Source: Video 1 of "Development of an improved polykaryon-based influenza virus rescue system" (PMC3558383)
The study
The authors transfect HEK 293T/17 cells (a human cell line) with plasmids carrying the eight influenza A genome segments to regenerate virus. They test whether adding a plasmid for the Maedi-Visna virus envelope protein (Env), intended to make cells fuse, affects virus recovery.

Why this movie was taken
It is the control for a companion movie of cells given the Env plasmid. Here 293T cells received 0.4 µg of a GFP-expressing plasmid plus 0.4 µg of an inert plasmid (B1), with no Env; no influenza plasmids are listed. Cells were kept in medium containing foetal calf serum. Single panel: phase contrast (grey) with GFP overlaid (green, marks cells containing GFP). 20x objective; no scale bar. 163 frames, about 10 min apart, covering 27 h, from 19 h to 46 h after transfection; the printed clock starts at 0 h. Playback speed x4200.

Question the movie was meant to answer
How do cells carrying GFP and the inert plasmid behave over this period, in shape, division, contacts with neighbours and distribution of GFP?

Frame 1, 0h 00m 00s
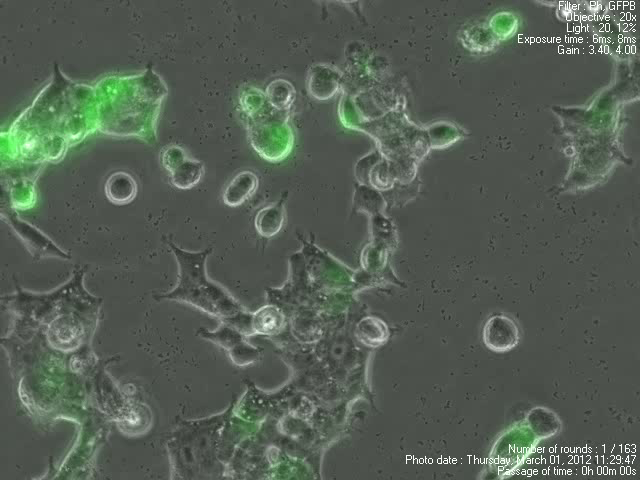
These are HEK 293T/17 cells, a human epithelial-like line that attaches weakly, grows in adherent islands and normally rounds up to divide. Each cell that took up the GFP plasmid and delivered it to its nucleus makes its own GFP, a soluble protein that fills the cytoplasm but cannot cross an intact plasma membrane. Its level therefore depends largely on how much plasmid a cell expresses, and its boundaries report whether neighbours remain separate. Without Env nothing has been added to fuse them, so this control shows what transfected cells do by themselves; in the companion movie, fusion should let GFP spread through shared cytoplasm.

At 19 h after transfection, expression is already well under way but patchy: one island is intensely GFP-positive, others hold a few dim cells, and many cells have no detectable GFP. Positive cells sit directly against negative ones, as expected if their cytoplasms are separate. The culture is sparse, and spread cells anchor islands through pointed, concave-edged protrusions. Scattered among them are rounded, phase-bright cells, which could be in mitosis, loosely attached or dying; a single frame cannot distinguish these. Outlines within the crowded islands are hard to resolve, so closely packed cells should not be taken for syncytia.

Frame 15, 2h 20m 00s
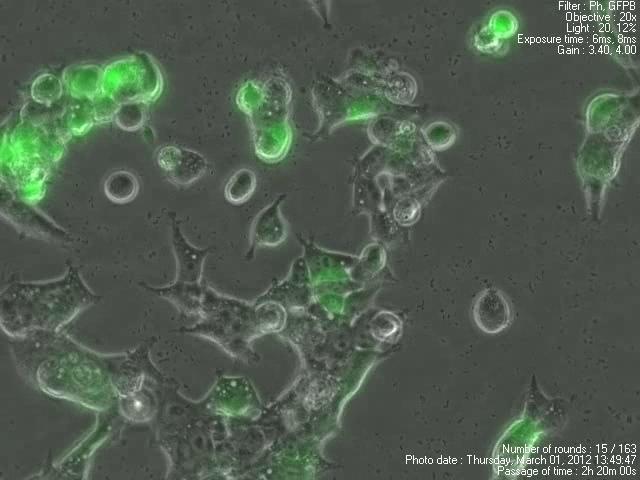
The 293T cells are remodelling their adhesions, and this shows that the bright island is made of separate cells. Its flat, pointed margin holds until about 1.5 h, then pulls in within some 10 min, leaving a GFP-containing remnant at a former anchor point. As it does so, a cell with little or no GFP rounds up inside that margin, between about 1h 20m and 1h 40m, and stays pressed against bright neighbours. Mitotic rounding would explain its shape, while actomyosin tension overcoming weak substrate adhesion probably pulled the sheet in. No division has followed by 2h 20m. The apparently continuous GFP sheet resolves into rounded cells with different GFP levels.

Elsewhere the right-hand island compacts into a column, while a cell group in the upper centre spreads and parts from the cluster below. In the central island, two GFP-positive cells stay separated by a clear boundary, with dark neighbours alongside. The isolated round cell near the bright island has stayed round throughout, longer than a typical mitosis, so it is more likely poorly attached or arrested.

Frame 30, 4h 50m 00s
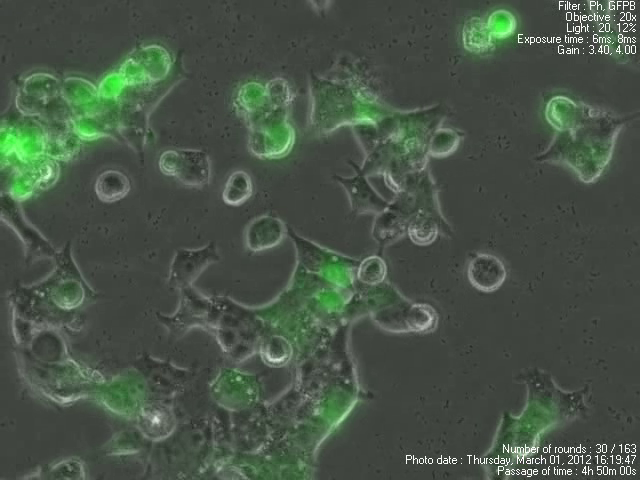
A GFP-poor 293T cell divides beside the bright island, and its daughters stay nearly GFP-free. The cell that rounded up at the retracting margin remains a single sphere to 2h 40m and is two similar dark bodies by 2h 50m. About 80 min of rounding followed by a split within 10 min fits mitosis and cytokinesis. The daughters flatten by about 3h 20m and extend pointed protrusions toward the old anchor remnant, probably through renewed adhesion and actin-driven spreading. They touch very bright cells without gaining GFP, which argues against cytoplasmic mixing there.

The right-hand column re-spreads into a fan, while its dome-shaped GFP-positive cell draws up into a sphere between about 4h 10m and 4h 30m. The GFP-positive teardrop cell in the centre also withdraws its processes and rounds up near the central island. The upper-centre group is again broadly joined to the cluster below, so their parting was temporary.

In the central island, dim GFP appears beside the bright pair by about 3h 40m. Because the pair stays bright and distinct, rising expression or cell rearrangement is likelier than fusion.

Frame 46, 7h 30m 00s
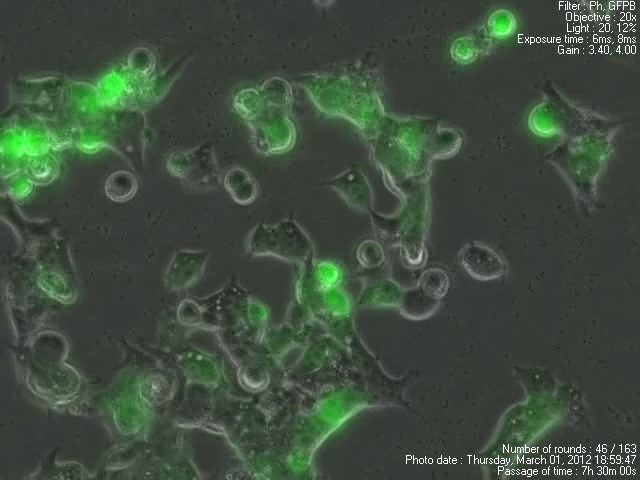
The 293T cells continue to make GFP, and now some with no neighbours attached brighten too. The small cell left of the upper-centre cluster and the polygonal cell that has parted from the central island both go from little GFP to a dim signal. Fusion cannot easily explain that, so the parallel rise along the cluster's stalk probably also reflects expression, helped by thickening as it narrows. In the central island, the dim sheet breaks up into discrete cells and the bright pair rounds but stays distinct.

The small, oval, nearly GFP-free body between the bright island and the upper-centre cluster already carries a faint dividing line as this interval opens; by 5h 50m the line is sharp and two similar lobes lie within one rounded outline. It is probably a pair of small cells, perhaps daughters that finished cytokinesis without spreading apart.

Adhesion remains dynamic: the rounded teardrop cell re-spreads onto the central island, and the isolated round cell to the right becomes spindle-shaped. On the bright island, a GFP-poor round cell now sits where a GFP-positive one was until about 6h 30m; leakage from a dying cell or rearrangement could explain this.

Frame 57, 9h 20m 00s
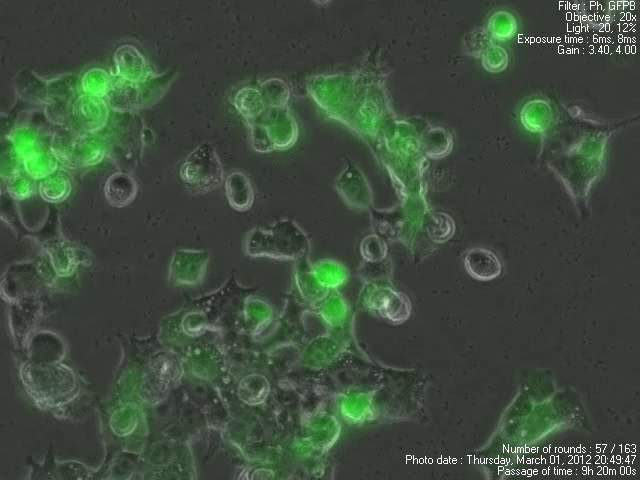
The 293T cells keep contracting and re-spreading while their cytoplasms stay separate. In the bright island, more of the sheet resolves into rounded GFP-positive cells, and the intensely positive wedge at the lower edge of the central island draws in after about 8h 40m, becoming compact beside a dimmer cell and a spread, nearly GFP-free margin. Loss of adhesion under actomyosin tension probably explains both.

On the right, the GFP-rich cell has stayed round since before 4h 50m, too long for ordinary mitosis, yet its dimmer neighbours, now extending a long process, have not gained its brightness. The GFP-negative spindle cell nearby extends a process toward the stalk at about 8h 10m and withdraws it by 8h 40m without acquiring GFP. The stalk tip flattens into a pointed foot as a round cell shifts off it.

The two-lobed pair keeps a clear cleft until about 8h 50m and looks smoother only as it turns at 9h 10m. Turning can hide the boundary, so two adhering cells remain the better reading, although incomplete division is possible.

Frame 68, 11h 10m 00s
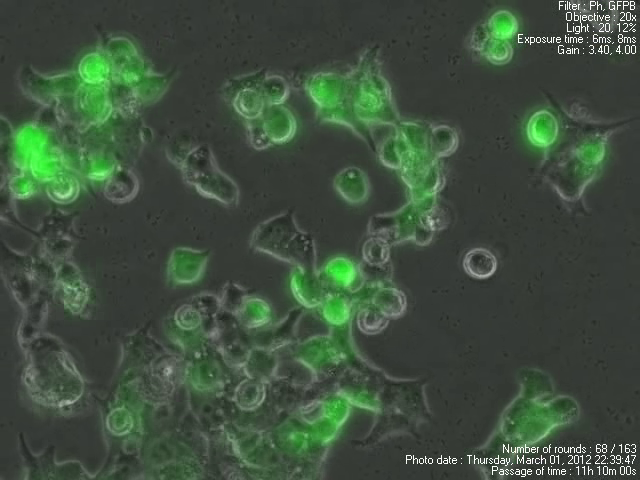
A GFP-free 293T cell divides above the central island while other cells remake contacts, and none of them visibly pools cytoplasm. One of the two joined dark cells there rounds up by about 9h 40m, stays spherical to 10h, is two equal small spheres by 10h 10m, and both have re-spread by about 10h 50m. This sequence fits mitosis closely, and the daughters stay dark beside strongly positive cells.

The small two-lobed pair meets its spread neighbour between about 10h and 10h 20m, then elongates beside it. The waist that persists there fits cell-cell adhesion, although cells with so little GFP are a weak test of fusion. A better test lies in the bright island, where a GFP-free round cell comes against a strongly positive one and stays GFP-free.

The bright wedge in the central island re-spreads within about 20 min, so its contraction was reversible, and the dark margin beside it gains no GFP. Above it, a dim, spread cell rounds into a brighter crescent beside the distinct bright pair, probably because its GFP is now in a thicker cell. Meanwhile the stalk's pointed foot withdraws and the upper-centre sheet separates into rounder cells, consistent with continuing adhesion turnover.

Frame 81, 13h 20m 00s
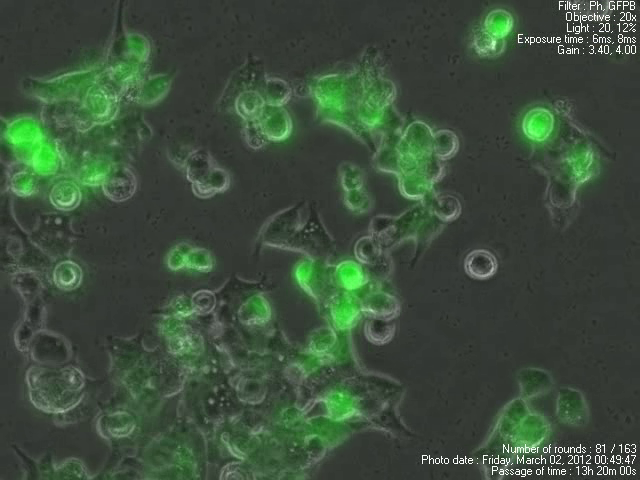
One 293T cell divides and another probably dies, and their neighbours do not share either change. The dim GFP-positive cell near the stalk rounds up by about 12h 50m, stays spherical to 13h 10m and is two equal lobes at 13h 20m, as expected for mitosis and cytokinesis. In contrast, the solitary polygonal cell is still flat at 13h and becomes compact and lobed within 20 min. That leaves little time for mitotic rounding, so contraction with blebbing, perhaps early apoptosis, is likelier there.

A bright round cell atop the bright island disappears between 12h 20m and 12h 30m. The GFP of that part of the island falls abruptly by about a fifth and does not recover, so membrane rupture or detachment fits better than spreading, and no neighbour gains a matching signal. In the upper-right group, granular, probably dead material overlaps the dimmer GFP-positive cell, which shifts from under its bright partner but keeps GFP.

The small two-lobed pair resolves into two rounded cells with slight GFP, confirming that it was two cells. Between about 13h and 13h 20m, the lower-right GFP-positive sheet resolves into discrete cells, one clearly separated at its edge, which argues against a syncytium.

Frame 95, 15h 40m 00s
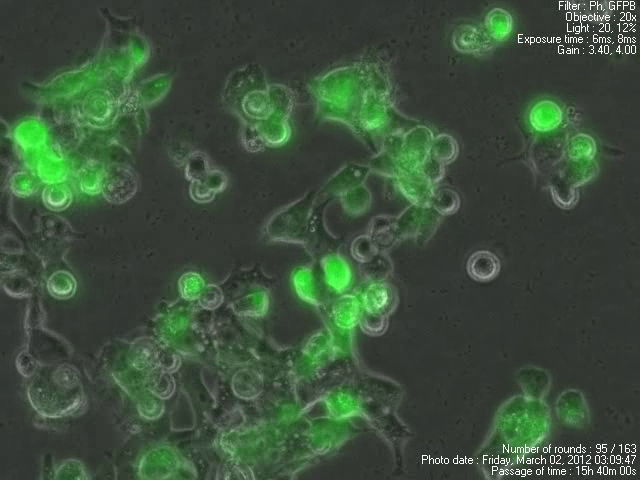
Two 293T divisions are visible, one completing and one new. The two lobes by the stalk bleb at first, then flatten from about 14h 10m into two dim GFP-positive cells with a clear boundary between them; by 15h 40m one is spread, reaching both the stalk and the neighbouring pointed cell, while the other is still round. Similar GFP in both is what equal partition of soluble protein at cytokinesis would give. Surface blebbing followed by re-spreading fits late division rather than death. At the left of the central island, a GFP-poor cell, rounding by about 14h 30m, is a clean sphere at 15h 20m and two smaller round cells at 15h 30m, another probable division.

The polygonal cell instead changes shape repeatedly, reaches the central island and ends as one round cell. Its retained GFP implies an intact membrane, but blebbing or early apoptosis remains possible. The GFP-free round cell touching it stays negative.

At lower right, two GFP-positive cells now share one rounded outline. Overlap or tight adhesion is likelier than fusion without Env, but this view cannot settle it.

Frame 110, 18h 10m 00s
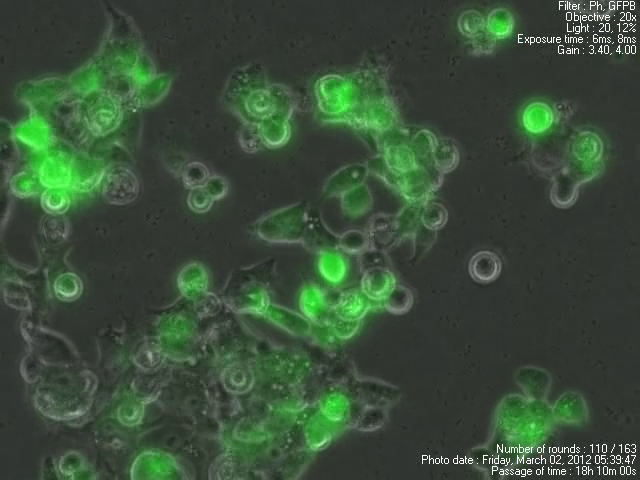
The 293T cells are building new contacts inside the central island without visibly sharing GFP. A GFP-positive cell below the bright pair spreads into the cell-free gap by about 16h and sends a process across it by about 16h 20m. The process reaches the half-moon-shaped GFP-positive cell on the far side by about 17h 10m and is drawn out into a thin strap by 18h 10m, probably through actin-driven protrusion, then tension between its two attachments. The spread, spiky cell beside this contact stays nearly GFP-free, and the bright pair stays distinct as its members move apart.

At lower right, the shared rounded outline divides into lobes by about 17h 20m, while the neighbouring detached cell joins the cluster. The clefts make overlap or tight adhesion the better reading of the earlier outline, and fusion less likely.

In the upper-centre cluster, the flat GFP-positive cell is still spread at 18h and compact, bright and lobed at 18h 10m. Retraction this abrupt suggests sudden loss of adhesion, and thickening could raise its signal; division or blebbing remains possible.

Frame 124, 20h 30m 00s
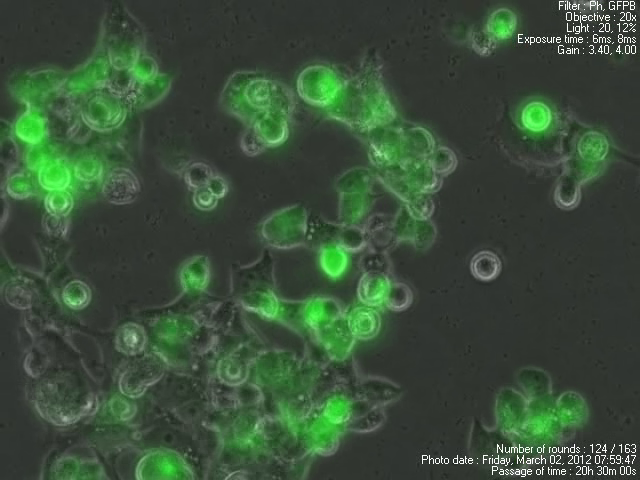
The 293T cells continue to keep their GFP separate, and the right-hand group gives a strong test. A thin, GFP-free cell draws in beside the very bright round cell, then spreads out around it by about 19h 40m and stays dark, so the two overlap or touch without visible cytoplasmic exchange.

In the central island, the strap and the GFP-positive cells below the bright pair re-spread by about 19h into a tensioned, concave-edged sheet. Uneven GFP persists along it, and the pair's brightest member, now apart from the others, remains distinct.

The lobed cell in the upper-centre cluster becomes one large round outline without resolving into two daughters, weakening division as an explanation. The probable daughters by the stalk pull together after 19h 40m and their boundary blurs; with similar GFP, overlap is likely but fusion cannot be tested.

In the upper-right group, the dim round cell loses its outline at about 18h 30m and GFP in its place falls by nearly half by 18h 50m, probably through lysis or detachment, while its neighbour stays bright. The lower-right cluster keeps its clefts, again consistent with adhering individual cells.

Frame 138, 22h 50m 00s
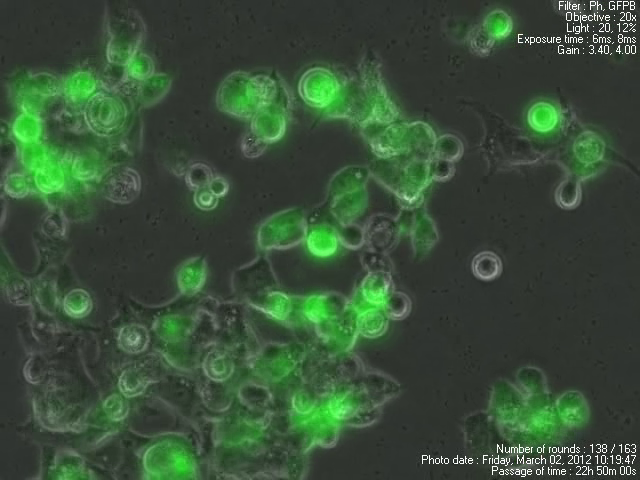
The 293T cells continue to move against one another without sharing GFP, and the very bright teardrop cell between the stalk and the central island gives a clear example. It elongates into two unequal lobes at 21h 10m, draws up toward the cells above it by 21h 20m, bulges again until about 21h 50m, then rounds and stays wedged between a moderately positive cell and a GFP-free round cell. The lobes never separate, so contraction and blebbing toward its remaining attachment are likelier than division. About 40 min after it settles, the round neighbour is still dark and the other keeps its lower level, so close contact has not visibly opened a cytoplasmic bridge.

On the right, the thin GFP-free cell draws into a spiky, branched shape beside the bright round cell and stays dark, supporting overlap or touching rather than exchange.

Adhesion changes remain reversible: the pointed GFP-positive cell atop the central island rounds by 21h 40m and is pointed again by 22h 30m, without division. In the bright island, part of the upper sheet retracts, leaving a compact bright cell. At its lower edge a round GFP-positive cell gives way between 20h 50m and 21h to a dim haze while total GFP there hardly changes, which fits flattening better than lysis.

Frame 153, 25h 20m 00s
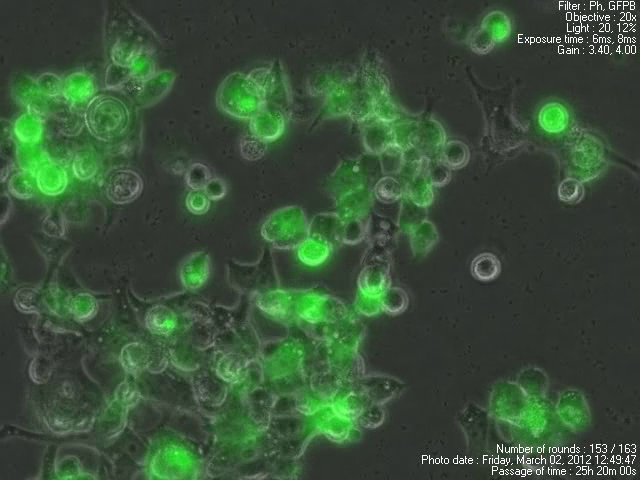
The 293T cells are still dividing this late, and neighbours still do not share GFP. The GFP-free cell on the upper edge of the central island draws in by 23h 20m, is compact at 23h 40m and is two equal, separate spheres at 23h 50m. These become pointed by 24h and spread again by 24h 30m. Rounding, a split within 10 min and paired re-spreading make mitosis and cytokinesis much the likeliest reading, and both daughters stay dark beside bright cells.

In the upper-centre cluster, the large bright round cell collapses between 24h and 24h 10m, leaving dimmer, granular, flattened material. GFP around it falls by more than a third in that one step and to less than half by 25h, while the adjoining cluster does not brighten. Simple flattening should keep the total, so membrane rupture with GFP leakage is likelier. The sheet beside it then resolves further into separate rounded cells.

The paired GFP-positive cells by the stalk spread and rejoin it by about 24h 30m, keeping a visible boundary between them. Below them, the round neighbour beside the very bright cell remains GFP-free. A cell above that bright cell flattens into a dim polygon, its slight GFP perhaps its own expression or glow from next door.

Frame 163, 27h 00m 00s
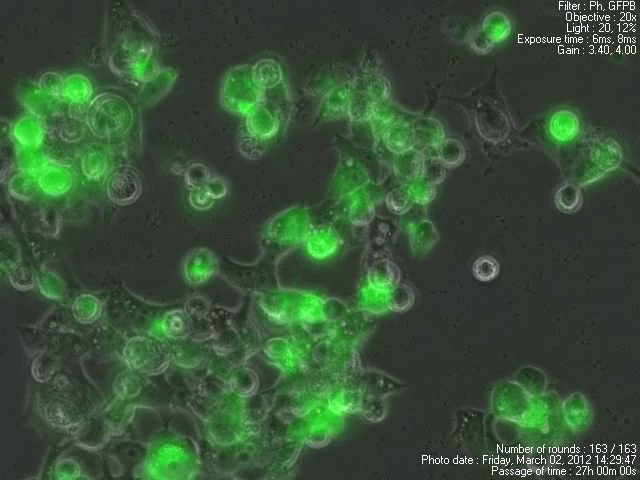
The 293T cells are still cycling between spread and rounded forms at 46 h after transfection. In the central island, a spread GFP-positive cell rounds by 26h 10m, elongates by 26h 40m and has two parts at 27h. Similar GFP in both and the roughly hour-long sequence fit division, but overlap or re-spreading is possible.

GFP still stays largely in its own cells. In the group just left of the upper-centre cluster, a round, dim cell moves up from between two brighter cells and stays dim, while a thin, GFP-poor cell remains spread alongside. The GFP-free cell atop the central island touches a GFP-positive cell by about 26h 10m and stays dark, while the positive pair at the far left pulls apart into two cells.

One case is ambiguous: in the small isolated cluster, a round cell loses about half its GFP between 25h 40m and 27h while the signal over its neighbour rises by less. That neighbour was already GFP-positive, so overlap, focus or leakage from a dying cell is likelier than fusion, but exchange cannot be excluded. Overall, this Env-free control shows adhesion turnover, several divisions, some deaths, and no clear syncytium.

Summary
The 293T cells behave as separate, weakly attached cells. Actomyosin tension and actin-driven spreading probably move them between flat and rounded forms, while soluble GFP stays inside intact membranes. At 0 h (19 h after transfection), expression is patchy, with one bright island among many negative cells. Its flat margin pulls in at about 1h 40m, revealing cells with different GFP levels. Expression then rises throughout: GFP-positive area grows about fourfold, from roughly 9% to 34% of the frame, and includes isolated cells by 7h 30m. At least five cells round up and split into two similar cells within one or two frames, at about 2h 50m, 10h 10m, 13h 20m, 15h 30m and 23h 50m, and another probably does so at 26–27 h. Probable ruptures or detachments remove a bright cell from the bright island at 12h 30m and a large one from the upper-centre cluster at 24h 10m without brightening neighbours. Between 16h and 19h, central-island cells form a strap and re-spread it into a sheet with uneven GFP. By 27 h, positive cells still sit beside dark ones.

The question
Cells in this Env-free control repeatedly round, re-spread, and make and break contacts; some divide or die, and GFP mostly stays within individual outlines. The movie answers this partly. Contacts and GFP separation are clearest: the lower-right sheet resolves into cells (13h 20m) that keep their clefts (20h 30m), and a dark cell spreads around the bright right-hand cell without gaining GFP (19h 40m–22h 50m). Division is well supported by shape, although nuclei are unlabelled. Four of the five clear divisions are in cells with little or no GFP; crowded bright islands hide outlines, so this does not show that GFP-rich cells divide less. Fusion of equally bright or equally dark neighbours would be missed, and one small cluster remains ambiguous (25h 20m–27h). No clear syncytium forms. The companion Env movie instead shows broad, continuous GFP-filled masses by 9h 20m, but it is one different field that starts with more GFP, so replicates are needed to size the effect.

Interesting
1. The bright right-hand cell stays round from before 4h 50m to 27h yet keeps its GFP. The long rounding is clear; its cause is not. Mitotic arrest or poor adhesion, perhaps from transfection stress, is possible. Test with a histone reporter, phospho-histone H3 and membrane-integrity dye, across plasmid doses.

2. Unusually large round outlines appear in the bright island and at the lower edge (20h 30m, 27h). They could be swollen or polyploid cells, failed cytokinesis, overlap, or rare Env-independent fusion. My confidence in any one is low. Label nuclei and membranes, image in depth, and mix cells of two colours to separate fusion from failed division.

3. Some isolated cells become GFP-positive only by 7h 30m, more than a day after transfection; the polygonal cell keeps brightening to about 11h. In HeLa and U2OS cells, transfected plasmid is expressed only after mitosis [PMC8776997], so late nuclear entry could explain this, as could slow accumulation. Rounding also affects brightness. Track labelled plasmid and nuclei, with cell-cycle arrest as a comparison.

